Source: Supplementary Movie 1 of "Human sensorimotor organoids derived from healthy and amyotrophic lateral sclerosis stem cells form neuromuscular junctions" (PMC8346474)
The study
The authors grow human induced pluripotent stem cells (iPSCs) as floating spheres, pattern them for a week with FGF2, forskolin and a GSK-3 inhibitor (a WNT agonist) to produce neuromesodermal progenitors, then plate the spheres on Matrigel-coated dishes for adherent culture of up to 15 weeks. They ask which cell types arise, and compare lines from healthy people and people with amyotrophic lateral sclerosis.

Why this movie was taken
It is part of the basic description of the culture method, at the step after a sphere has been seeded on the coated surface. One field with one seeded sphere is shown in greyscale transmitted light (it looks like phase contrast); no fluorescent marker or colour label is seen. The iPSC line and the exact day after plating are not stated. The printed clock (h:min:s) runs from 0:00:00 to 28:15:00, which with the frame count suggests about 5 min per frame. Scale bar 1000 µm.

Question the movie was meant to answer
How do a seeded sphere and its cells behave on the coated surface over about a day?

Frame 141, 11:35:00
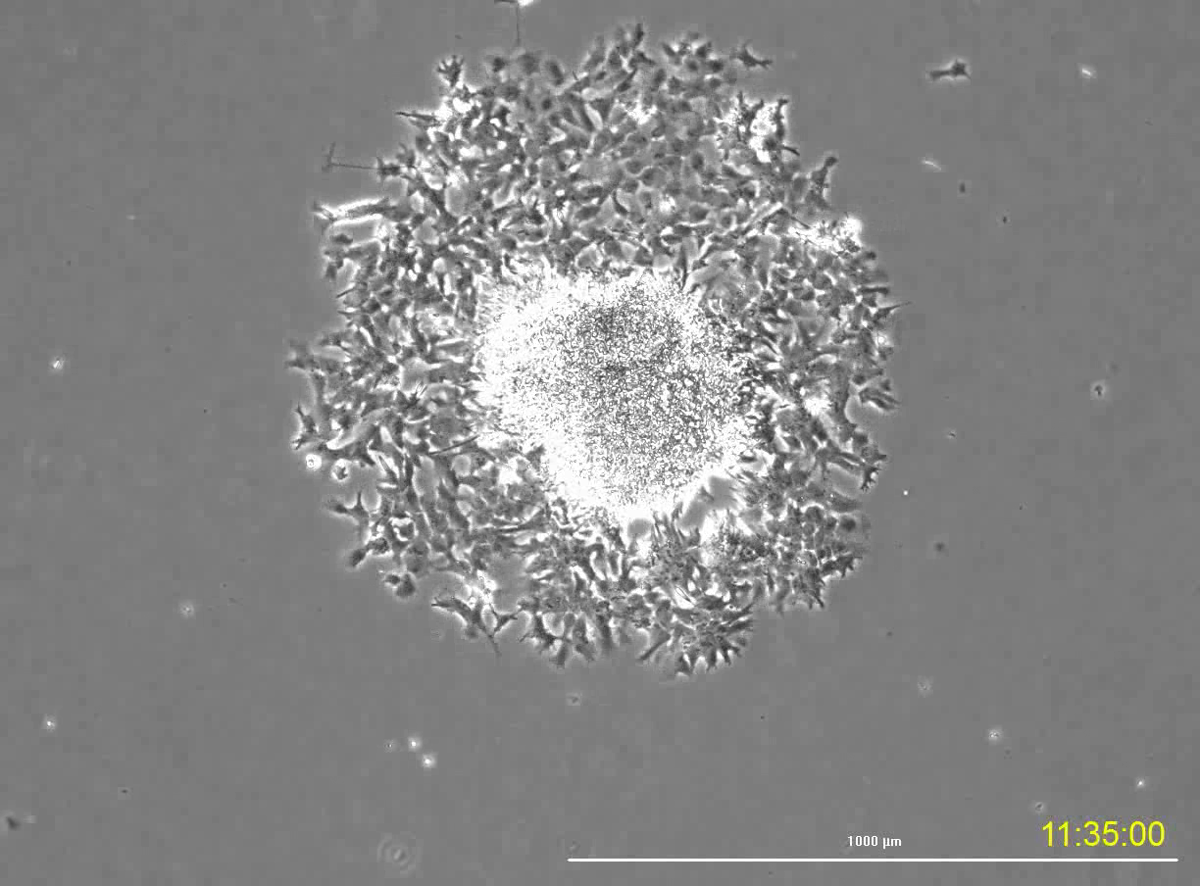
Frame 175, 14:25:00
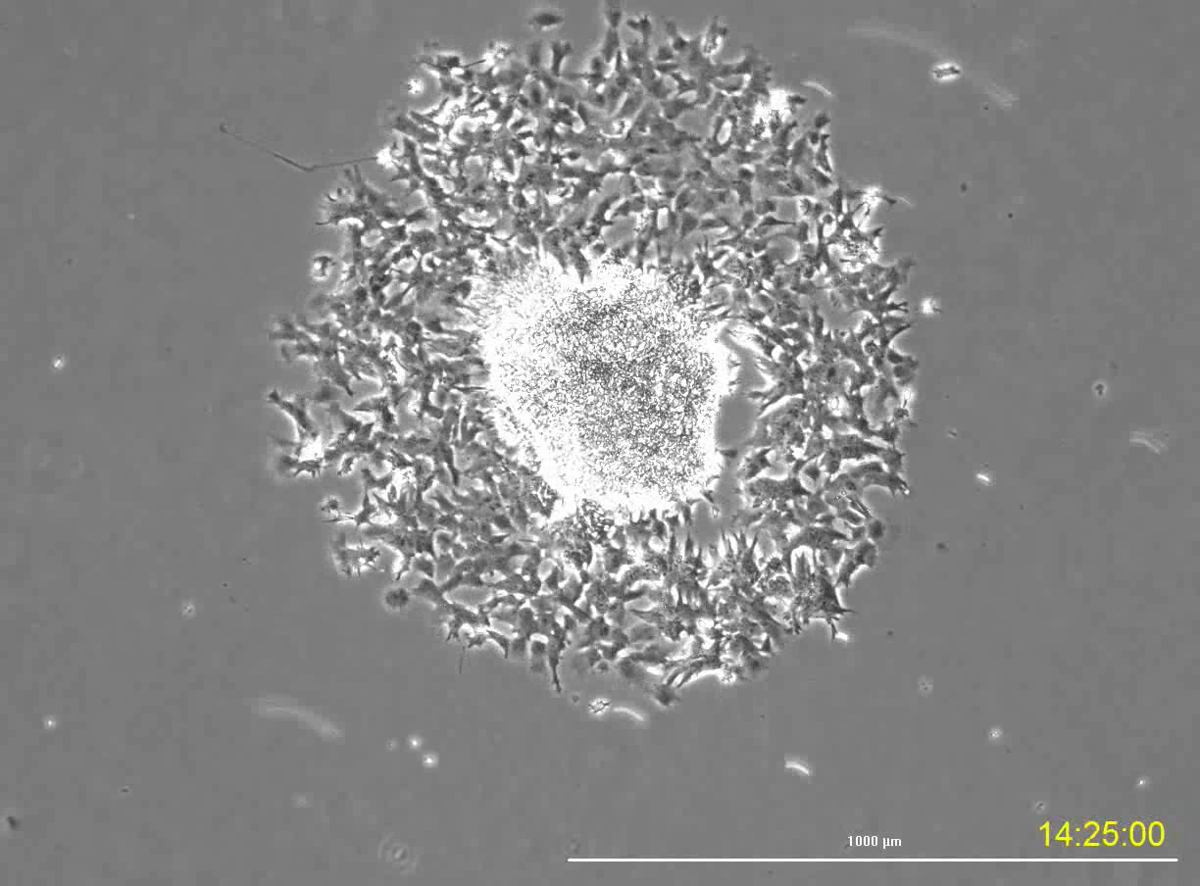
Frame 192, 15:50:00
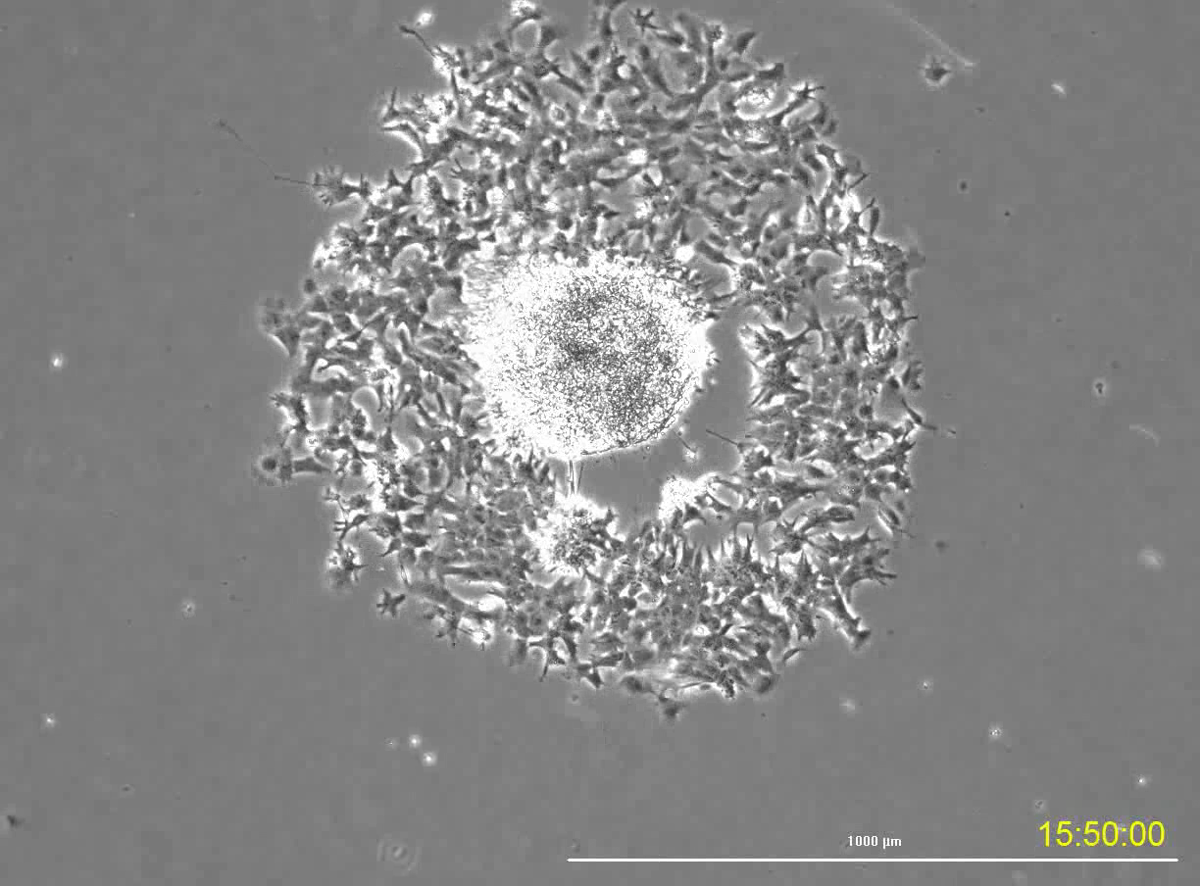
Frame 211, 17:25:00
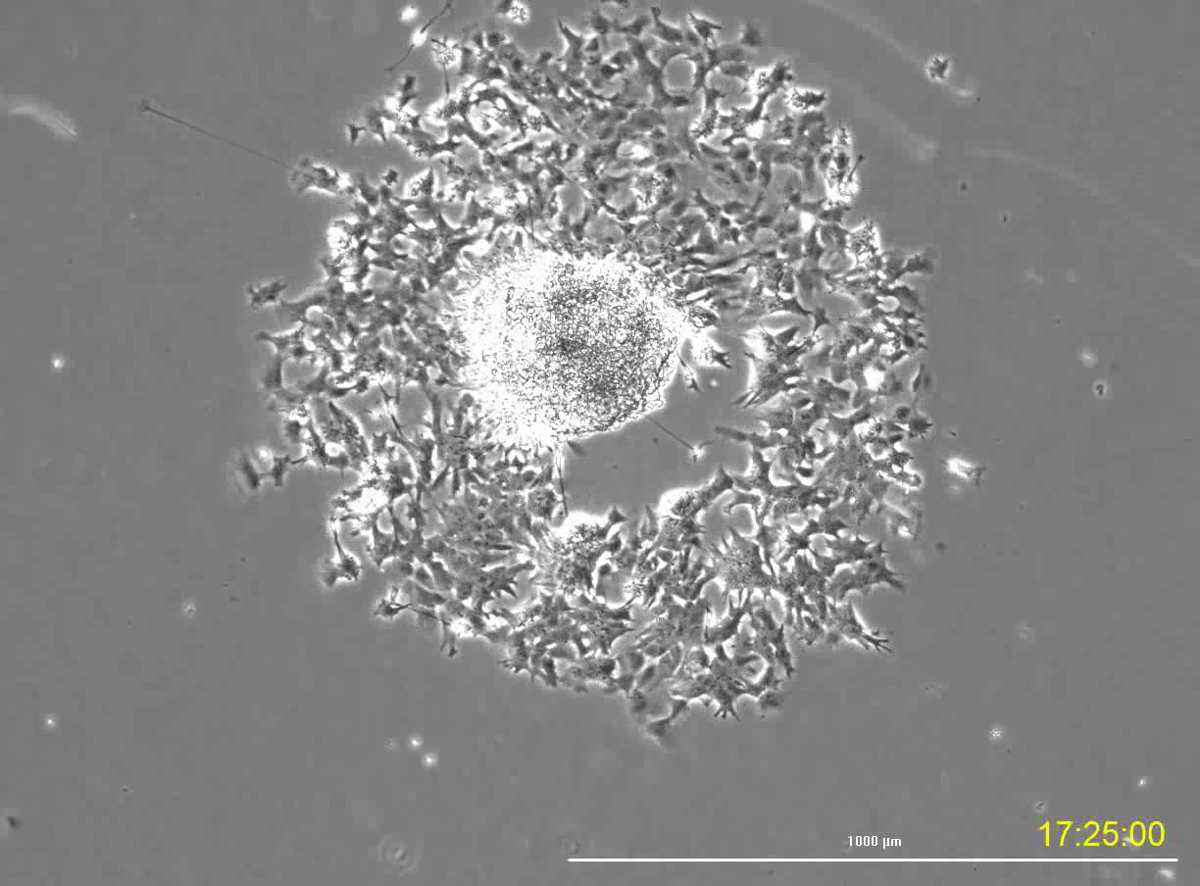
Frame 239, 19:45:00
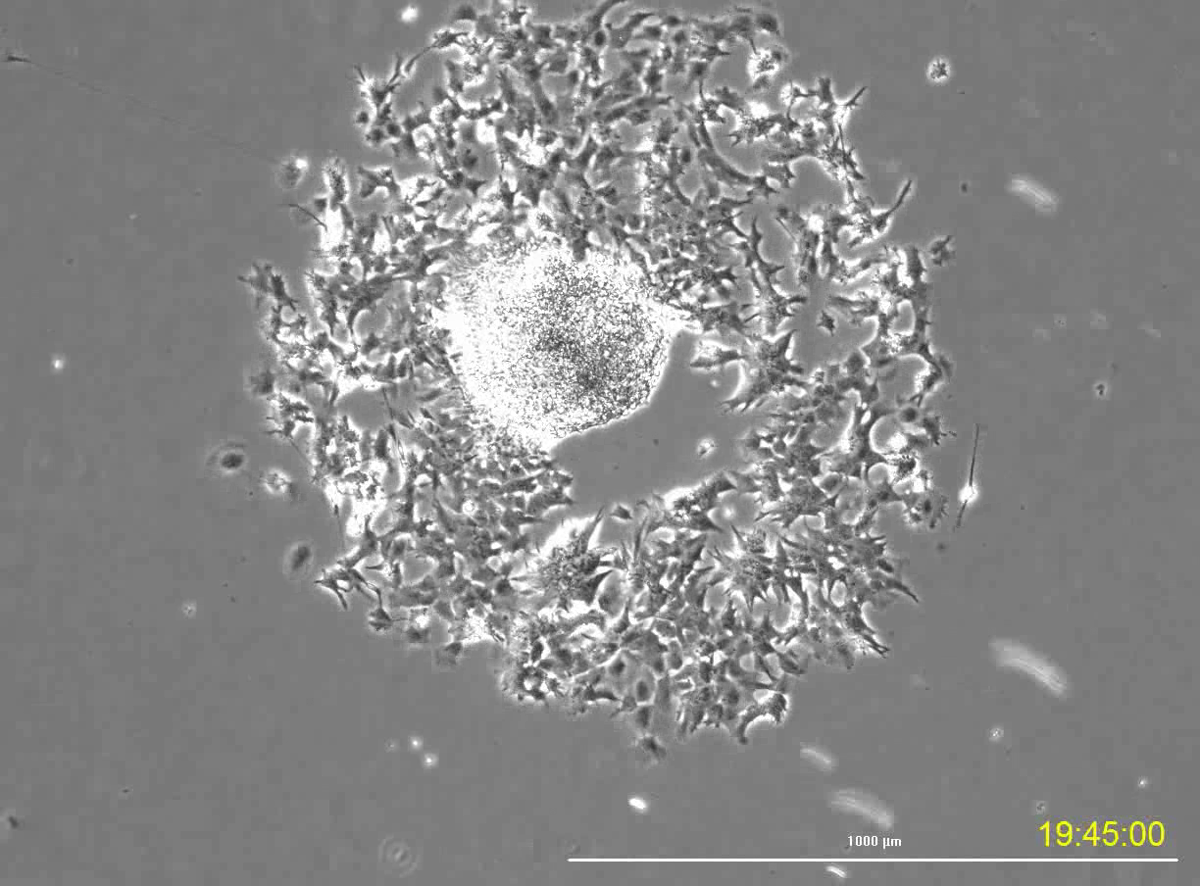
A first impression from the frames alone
Staged tearing ends with the last anchor letting go and a recoil of about 120-150 µm within one 5-min interval. Seen: small bare patches (about 11:35) lengthen over hours, a second tear opens below, strands bridge both, then the last corner releases between 15:45 and 15:50 and the core rounds, leaving clumps on the halo. Inference: this resembles fracture at an adhesive interface, with slow growth between pinning points and then sudden release of stored tension. The clumps left behind suggest that failure ran partly through core tissue. This would be a spontaneous tissue-scale rupture during routine outgrowth, possibly an uncontrolled source of variation between cultures.

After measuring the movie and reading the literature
Seeded tissue ball tears loose and snaps back
In the one sphere filmed, one side of the dense core slowly peeled away from its own outgrowth over about 4.6 hours, until its last pinned corner parted and the edge sprang back by about 110-130 µm within one five-minute interval.

The film was made to show cells crawling out of a seeded sphere. They do, but in this one sphere the dense core also parted from its own outgrowth. What is missing comes first: there is no second sphere, no force measurement, no inhibitor and no faster film, so the cause is untested.

What is seen holds up with small corrections. The first bare patch opens at the lower right at frames 134-136, about 11:05-11:15. It widens over hours along the right flank, a second gap opens below, and strands cross it. Bare area rises from about 460 µm² at frame 134 to 12,500 at frame 191 and 21,400 at frame 192; that last step is the largest of 340 intervals and twice the next. In that interval a stretched neck at the last corner disappears and a bright clump stays on the halo. The edge retreats 111-128 µm at the corner, but only 18-28 µm on neighbouring rays, then creeps for an hour or more. The stated 120-150 µm is slightly high. Stage jitter, focus, brightness and static background are ordinary at that moment.

The interpretation is partly supported. A vanishing neck, a fast retreat followed by creep, and core texture moving away from the corner (weak correlation) fit release of stored tension. The halo moved no more than one pixel and the far edge of the core stayed still, so relaxation was local. Against a general rupture story, the right flank opened gradually, and of two gaps beside the core only one ended in sudden release; the other closed. A pull from the upper left is possible, but the drift rose only as the flank opened, and early in the film the core moved the opposite way. Five-minute frames cannot separate elastic snap from quick contraction, and tearing through core tissue is only suggested by the clump.

The other three films show mature muscle and cannot test it. The paper cites the film only for outward migration; the passages, figures and supplement pages examined do not mention tearing.

The physics has precedents: aggregates and epithelial islands retract when tension outweighs adhesion. The passages read do not show a core parting from its halo, but a likely nearer paper on migrating aggregates was not opened. I score it as a real, modest single case. The next step is to count such releases across many imaged and unimaged spheres and film at seconds-scale intervals; myosin inhibition needs care, since blebbistatin could itself induce de-wetting.

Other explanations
These overlap and are not meant to sum to 100%.
(a) Asymmetric pull by the upper-left attached side as a main contributor (about 30%). For: core drift toward the upper left rose to about 14 µm/h at f170-184 and its upper-left boundary advanced after about f70. Against: that rise coincides with the right flank opening, so it may be a consequence; drift at f60-135 was slow (1-2.5 µm/h), leftward and slightly downward; at f1-30 the core moved about 16 µm/h the other way, to the lower right; boundary rays are noisy.
(b) Rapid active contraction within 5 min rather than stored tension (about 20%). Not excluded; the vanished neck favours release.
(c) Local cell death or weak coating at the anchor (about 15% as a contributor). Bright rounded cells appear later in the halo; the halo itself stayed attached. Not tested by a marker.
(d) Mechanical disturbance such as medium flow (about 7%). Floating debris streaks are common. Against: ordinary jitter, focus and brightness at f191-192 and onset 4.6 h earlier; the reduced background correlation comes after the release.
(e) Splice or dropped frames (under 2%): clock and static background are continuous.

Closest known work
Nearest opened: PMC11285874 (passages read). Same: aggregate and expanding monolayer coexist, protrusions retract and cells detach, and weak cell-matrix tension gives de-wetting. Differs: cyclic retraction at the edge of S180 aggregates on micropatterned gels, no tear between core and halo in the passages read. Blebbistatin could itself induce de-wetting there, so 'inhibitor blocks it' is not a clean test.
PMC8514103 (passages read): RAS-activated MCF10A islands dewet abruptly, from lower matrix adhesion and higher tension, prevented by ROCK or myosin II inhibition. Differs: oncogene-driven monolayer, no halo, no single-anchor recoil.
PMC10165398 and PMC13469578: abstracts only, not opened (single-cell rounding with retraction fibres; model of monolayer holes).
Not opened: PMC6753015 (Active wetting) and PMC6304987 (Spontaneous migration of cellular aggregates), seen as references; the second may be nearer. PMC4050549 unavailable.
Left as new: only the case, one human stem-cell sphere whose core parts from its own outgrowth in steps with a final sudden release.

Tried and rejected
Threshold core area and circularity were too noisy: at f192-193 they merged the left clump with the core, and larger area drops at f266-267 and f299-300 are segmentation jumps, so rounding is a visual statement. Registration on sparse background gave spurious shifts of about 100 px; replaced by bounded correlation. A first drift script returned nothing. Halo recoil was sought and not found above 1 px; the same map found motion at the core margin, though only 1 lower-right core patch matched (about 20 µm). My earlier reading that the core drifted steadily to the upper left before the tear is withdrawn: early drift was to the lower right and f60-135 was slow and slightly downward. The upper-left notch with strands (f1-50) closed without a sudden recoil that I found.

